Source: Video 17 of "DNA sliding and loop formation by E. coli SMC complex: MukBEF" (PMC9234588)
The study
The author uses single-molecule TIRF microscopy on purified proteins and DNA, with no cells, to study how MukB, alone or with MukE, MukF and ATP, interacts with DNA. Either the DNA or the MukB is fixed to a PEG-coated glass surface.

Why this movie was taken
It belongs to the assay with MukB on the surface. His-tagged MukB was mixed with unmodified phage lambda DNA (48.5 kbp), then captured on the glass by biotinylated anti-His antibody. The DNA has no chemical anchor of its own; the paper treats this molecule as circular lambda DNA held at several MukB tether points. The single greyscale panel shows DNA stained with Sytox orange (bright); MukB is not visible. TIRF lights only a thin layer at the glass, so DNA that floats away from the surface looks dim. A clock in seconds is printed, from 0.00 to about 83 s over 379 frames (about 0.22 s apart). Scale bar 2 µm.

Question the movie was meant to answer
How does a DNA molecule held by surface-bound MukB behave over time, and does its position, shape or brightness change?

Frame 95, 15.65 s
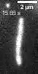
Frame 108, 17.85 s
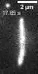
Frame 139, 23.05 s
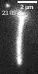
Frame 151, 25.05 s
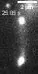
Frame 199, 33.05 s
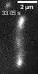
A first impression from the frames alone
One of two DNA strands between the grips is probably lost within about 0.2 s, and DNA piles up at both grips while a thin link survives. Seen: the rod is whole at 24.65 s. By 24.85 to 25.05 s the interior has lost most of its Sytox signal and compact masses sit at both tips. At 25.20 s a continuous faint link joins them again, and the neighbouring spot is still sharp. Established: dye-sensitised cutting of stained DNA and entropic recoil can act this fast; known SMC motors cannot reel in micrometres in 0.2 s. Inference: one side of a circular lambda broke and both free ends recoiled to separate MukB grips. The grips therefore stayed closed on the DNA when tension changed abruptly. Sudden release of unseen internal bridges or grips is a weaker alternative, because it does not easily put mass at both ends.

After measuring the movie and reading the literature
A held DNA ring snaps on one side
A ring of DNA held at two points by the protein MukB lost about half of the signal between those points within one camera frame while bright spots formed at both, and the paper itself already shows this moment and explains it as the DNA breaking.

Three things could not be tested: why the DNA was cut, whether MukB's rings were closed, and whether all the DNA lost from the middle went to the ends. In the cleaner measurement only about half of it did. What is seen is one event in one molecule, and the source paper already reports it.

A DNA ring is stretched between two surface points where MukB holds it, so the rod seen at first is two DNA strands side by side. Between 24.65 and 24.85 s, one camera frame, the middle dims and compact masses appear at both tips. The middle falls to 0.50 of its earlier signal, or less given clipped pixels, and both end boxes brighten in the same frame. The neighbouring spot stays sharp and no frame repeats. A faint link remains until about 36 s.

The best explanation is a break on one side of the ring, with both free ends recoiling to the holding points. A brief dimming at frame 145 shows what DNA lifting off the surface looks like: it recovers at once. The loss at frame 150 lasts. Two observations go against a simple reading. The link returns almost to its old brightness at frames 184 and 186, probably because a loose tail lies along it, and a drop as large as the break follows. Sudden release of a hidden grip is less likely but cannot be excluded from this movie alone.

Of two other single-molecule break movies, one repeats the full pattern. In mmc19, where the two sides are separately visible, one side falls from 18231±3057 to 2534±807 while the other is unchanged, and DNA gathers at both flanking points. In mmc18 the whole link is lost and only the left point gains signal, so it is a break of another form. The raised-laser field, mmc21, does not help: its brightness has no step that would mark the change.

Fig. 4B of the paper shows this molecule at 24.8 s, with a diagram of one broken side and both ends still held, and the legend says the plasmid breaks then. The text says laser light commonly triggers this. The DNA is a 44 kb plasmid, not lambda, and the file is the paper's Video S15. Light-driven breakage of single stained DNA molecules is known elsewhere too (PMC5561226). What remains new is a number for the author's drawing, so the interest is low.

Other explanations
1. Sudden release of an unseen bridge or grip without a break (about 5%): for, it needs no cut and the mass balance is incomplete; against, slack does not readily put compact mass at both tips while the link halves, and mmc19 shows an arm parting. It cannot be excluded from this movie alone. 2. DNA leaving the TIRF layer (about 2%): frame 145 is such a dip (1080), recovers in one frame and the bottom tip gains nothing; the frame-150 loss persists. 3. Motor reeling (under 1%): the Methods for this assay list no ATP, and micrometres in under 0.2 s is too fast (established). 4. Focus, splice or display artefact (under 1%): neighbouring spot unchanged, no repeated frames.

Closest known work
PMC9234588 (opened): same molecule, same moment, same explanation. PMC5561226 (opened): real-time double-strand breaks in single YOYO-1-stained T4 DNA under illumination; same dye-sensitised breakage, but free DNA and no SMC protein. PMC4725763 (not opened, abstract opening only): B. subtilis SMC sliding and condensing on stretched DNA. Left as new: only the number 0.50 (upper bound) for the link, which quantifies the author's own drawing.

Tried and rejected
Mass balance: inconclusive, as end gains are about half of the loss in the clean band. mmc18 as a full repeat: withdrawn; its link falls from 11582 to 2093 (frames 38-39) and to about 500-1000, left tether rises from 11957 to 17599, right does not (12219 to 12209). mmc21 as laser-dose evidence: withdrawn; mean brightness declines smoothly (66.4 to 53.0) with no step above 0.75, so the laser increase cannot be located in the file, and strand loss there was seen, not counted. First arm mask for mmc19 was badly placed and was redrawn. mmc16 shows compact captured spots, no stretched ring to score; mmc20 is a different condition (MukEF, ATP, high salt) in which breaks were not scored. There is no no-laser or no-break control.

